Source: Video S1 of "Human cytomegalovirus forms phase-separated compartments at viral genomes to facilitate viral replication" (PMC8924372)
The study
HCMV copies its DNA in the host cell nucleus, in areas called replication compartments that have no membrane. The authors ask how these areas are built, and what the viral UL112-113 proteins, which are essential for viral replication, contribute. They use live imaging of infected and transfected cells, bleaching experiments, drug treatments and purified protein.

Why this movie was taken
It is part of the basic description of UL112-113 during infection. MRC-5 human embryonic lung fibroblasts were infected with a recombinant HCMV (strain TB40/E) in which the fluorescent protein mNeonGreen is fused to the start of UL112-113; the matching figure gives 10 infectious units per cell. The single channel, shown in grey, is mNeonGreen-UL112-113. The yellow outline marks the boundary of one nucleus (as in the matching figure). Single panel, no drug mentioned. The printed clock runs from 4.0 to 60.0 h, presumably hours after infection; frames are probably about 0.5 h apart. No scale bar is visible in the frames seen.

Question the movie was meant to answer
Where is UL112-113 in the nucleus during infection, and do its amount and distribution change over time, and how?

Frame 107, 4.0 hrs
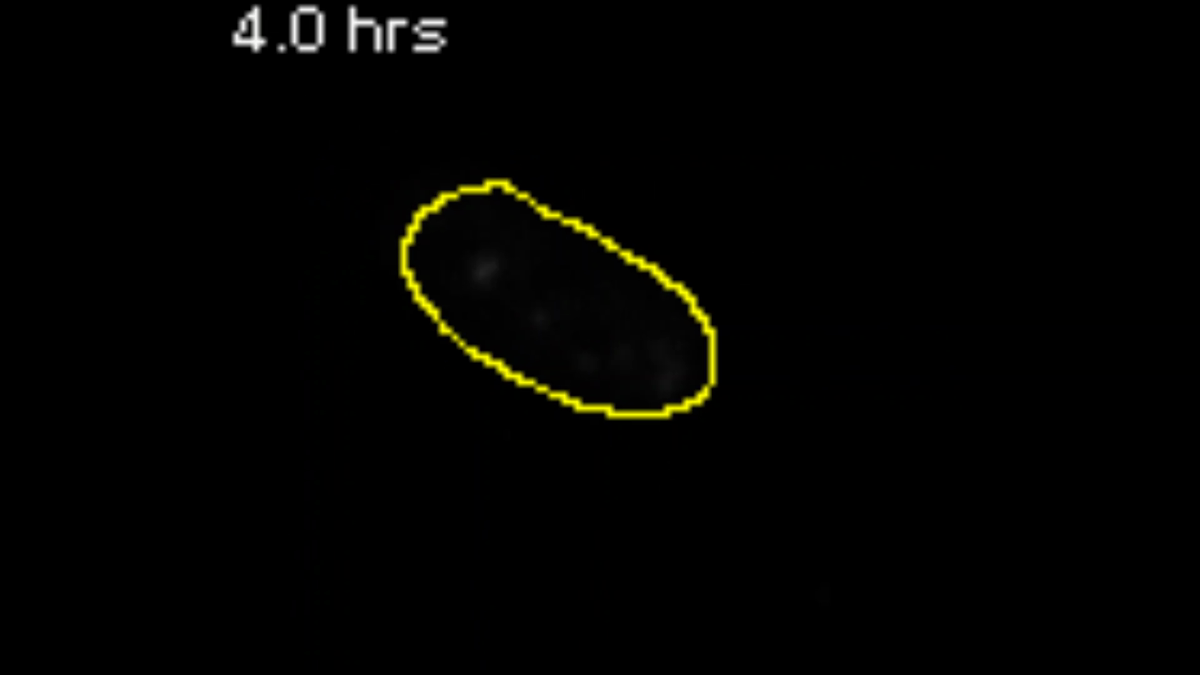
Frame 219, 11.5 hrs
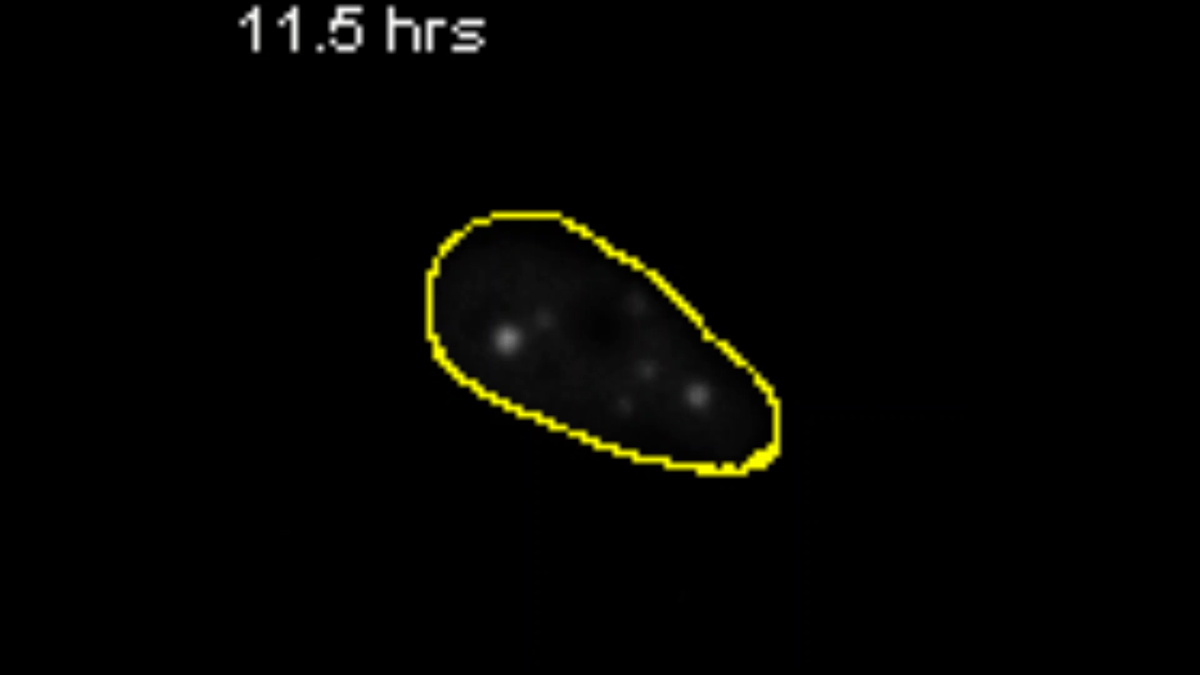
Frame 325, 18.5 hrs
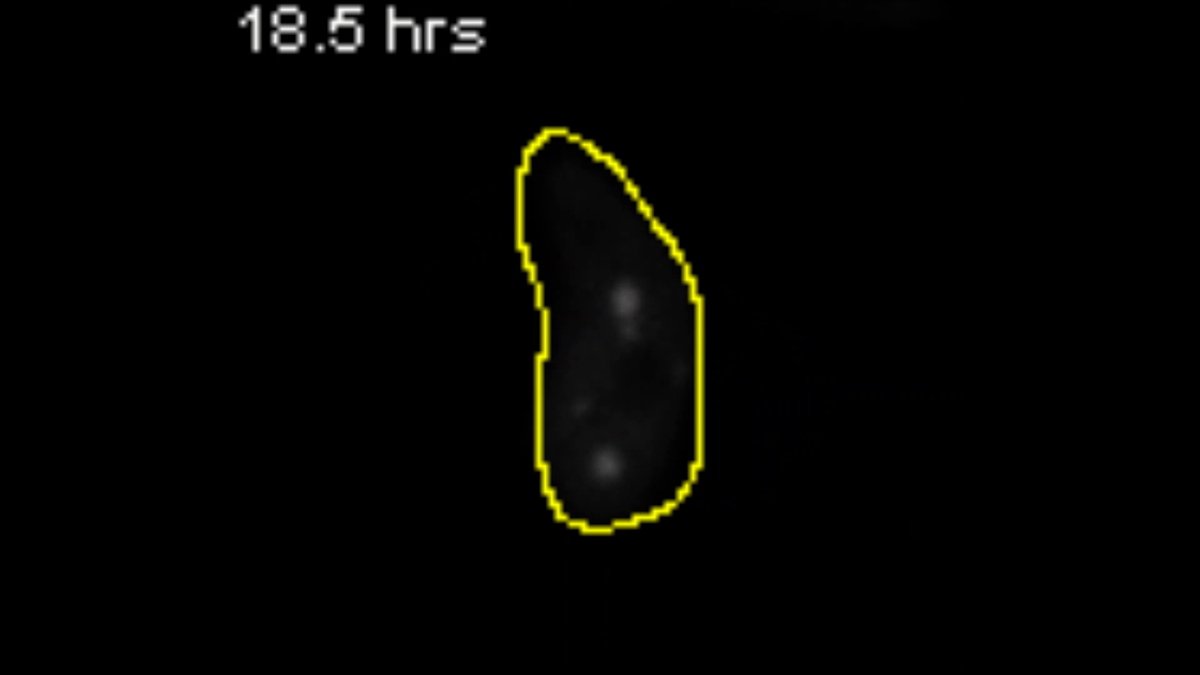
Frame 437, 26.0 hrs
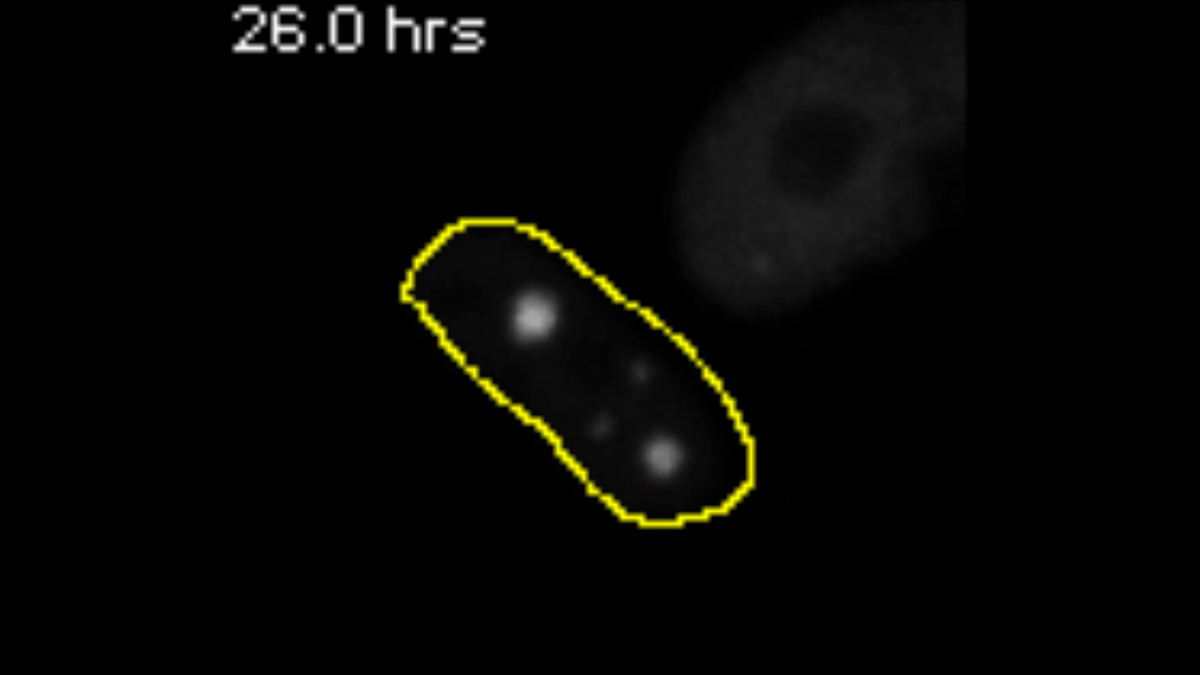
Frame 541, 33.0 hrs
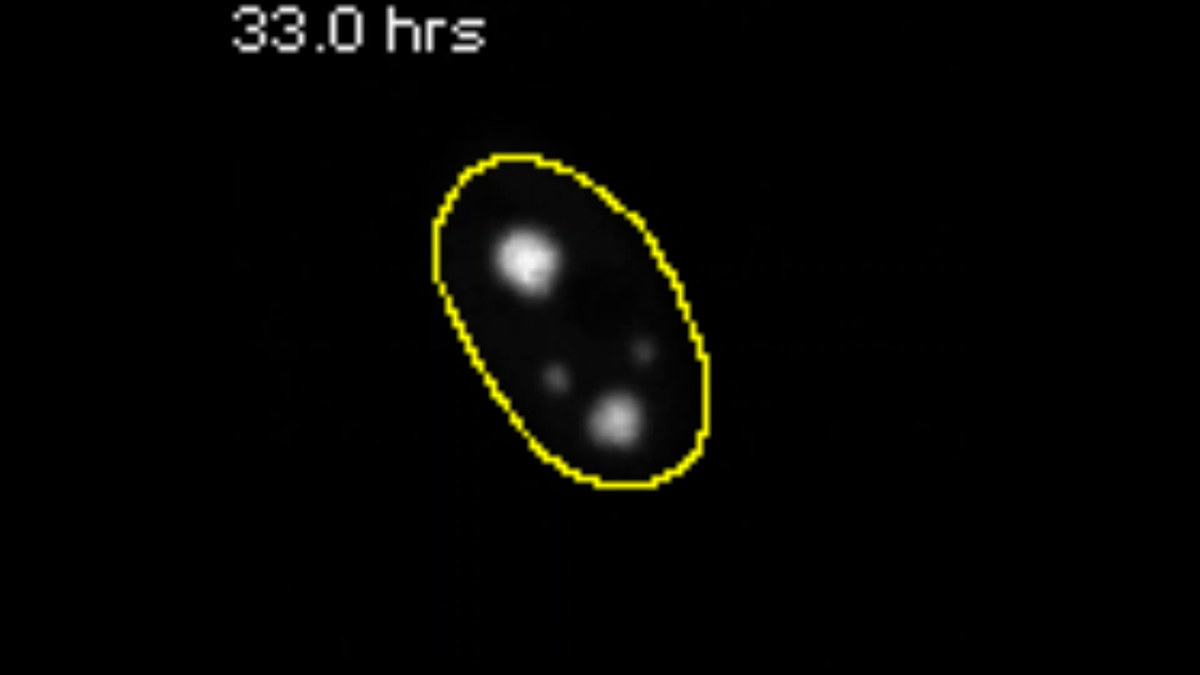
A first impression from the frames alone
The two sites that become large compartments are already dominant by about 5.5 h, more than a day before they change shape. Seen: by 5.5-7 h the brightest of about six foci lie toward opposite ends of the nucleus. These two appear traceable through the 7-19 h plateau and both nuclear turns to become the elongated and compact bodies. Their signal ratio stays roughly constant from 26 to 33 h, and the weak foci gain protein rather than shrinking. No late-appearing focus takes over. Inference: site fate is set very early, perhaps by genome number, PML association or which genome is first transcribed, rather than by later competition or ripening. It may help explain why few of many input genomes found compartments.

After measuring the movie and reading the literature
Two leading viral spots persist; weaker ones join
In one cytomegalovirus-infected nucleus, the two brightest viral protein spots at about 5 hours can be followed to the two large compartments two days later, while the weaker spots grow too and then disappear beside them, at least two of them by visible contact.

Limits first: this is one nucleus, in two dimensions, sampled every 30 minutes, with no marker for genomes or PML. Neither other movie follows an infected nucleus over time, so generality and cause are untested.

Within that nucleus the first reader's observation holds. The two UL112-113 foci that lead at 4–6 h can be followed to the two large bodies at 40–60 h. At 5.5 h they carry 36 and 33 thousand units, the next focus 9, and none later overtakes them. The nuclear turns at 17–23 h do not break the tracks: keeping identities always fits better than swapping, and the nucleolus is a landmark. The paper's Figure 1B is the same nucleus at 5 h steps and agrees.

The order within the pair is not set early. A/B is 1.1 at 5.5 h, 1.0 at 15.5 h, and 1.6–1.9 only at 26–33 h.

The weaker foci are the informative part. Seven foci become two, five losses. Two visibly touch the compact body at 38–40 h; two vanish beside A and B at 18–19 h; one vanishes beside A near 7 h. Coalescence is the likeliest reading, since the paper shows droplet fusion in another cell (Figure 1D), but only two of five have visible contact. The gain of A at 18.0–18.5 h (13.2, scatter 3.7) suits the loss of a neighbour of 12.4, though overall growth begins then too; at 38–40 h scatter is too large for a balance.

Weak foci did not starve. All foci dimmed together between 8 and 17 h, then from 20 to 30 h strong foci grew 5.9–6.5-fold and weak foci about 4.1–4.4-fold with local background, with a negative mirror control. So growth was near-proportional with a modest disadvantage for weak foci. That disadvantage, and slightly greater early dimming by one of two measures, leave room for slow ripening, which the Discussion proposes as a possible limit on replicating genomes. It does not look like the main route by which sites were lost here.

The claim that fate is fixed by 5 h is therefore only partly supported: membership is early, the cause is unknown, and simple persistence of large droplets is enough. Reduction from 2–10 assemblies to a few large ones by fusion is already described in mouse CMV, and compartments coalesce in HSV and adenovirus. What remains new is a per-focus lineage and growth record in one human CMV nucleus. Tracking many nuclei in 3D with labelled genomes would decide it.

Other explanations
(1) Fate of sites set by about 5 h through genome number, PML or first transcription (first reader). For: pair membership is early. Against: A/B order is not early; weak sites were not switched off, they grew 4-fold. Cause untested. 20% as a complete account.
(2) Ostwald ripening (paper's Discussion). For: large stay large, no new leader, weak foci grow a little less than strong, and by thresholded flux dim a little more at 8–17 h (0.58 against 0.67). Against: by contrast they dim no more (0.71 against 0.66), and all grow at 20–30 h. Slow ripening masked by new protein is not excluded. 20% as a main cause.
(3) Focal loss instead of fusion. For: 2D data, turning nucleus at 18–19 h, one weak focus briefly missing at 6.5 h. Against: visible contact at 38–40 h. About 30% for any one of the three earlier losses, 10% for the last two.
(4) Identity swap at nuclear turns. Against: a check and the nucleolus. Under 5%.
(5) Simple persistence: the largest liquid droplet tends to stay largest, with no fate decision. 60%, overlaps with the best explanation.

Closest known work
Nearest: PMC10053344 (opened), mouse CMV, fixed cells: homologous protein forms 2–10 assemblies at 6 hpi, fewer and larger by 16 h, one to three in a third of cells, read as fusing and growing. Left as new: lineages and per-focus growth in one live human CMV nucleus.
PMC8924372 (opened), source: fusion, growth, ripening proposal; same nucleus shown.
PMC6546242 (opened), HSV review: few founding genomes, compartments coalesce and differ in size.
PMC8877148 (opened), Marek's disease virus live: one or two unequal compartments grow gradually.
PMC8473285 (opened), adenovirus: live fusion with volumes.
PMC9147375 (opened), review of the same model.
Taylor 2003, Chang 2011, Kobiler 2011 and Tomer 2019 are known only through citations; not opened. No paper found tests early rank against final compartment.

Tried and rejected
Splices and repeats: frames are held for each clock step, no step missing. Saturation not found. First nuclear mask failed at 7.0 and 8.0 h, repaired. Apparent A/B swaps by flux at 6.5 and 15.5–16 h are rank flips, not positional swaps. Halo bleed from B as cause of weak-focus growth: mirror control negative, though many mirror positions fell outside the nucleus or near another focus. The 6.5-fold value for the weakest focus fell to 4.4 with local background, so exactly equal growth is not claimed. Flux balance as proof of the 38–40 h fusions rejected because of scatter. mmc3 photometry rejected: overlapping apertures and saturated display. Late watershed splits one body into several peaks; those values unused.

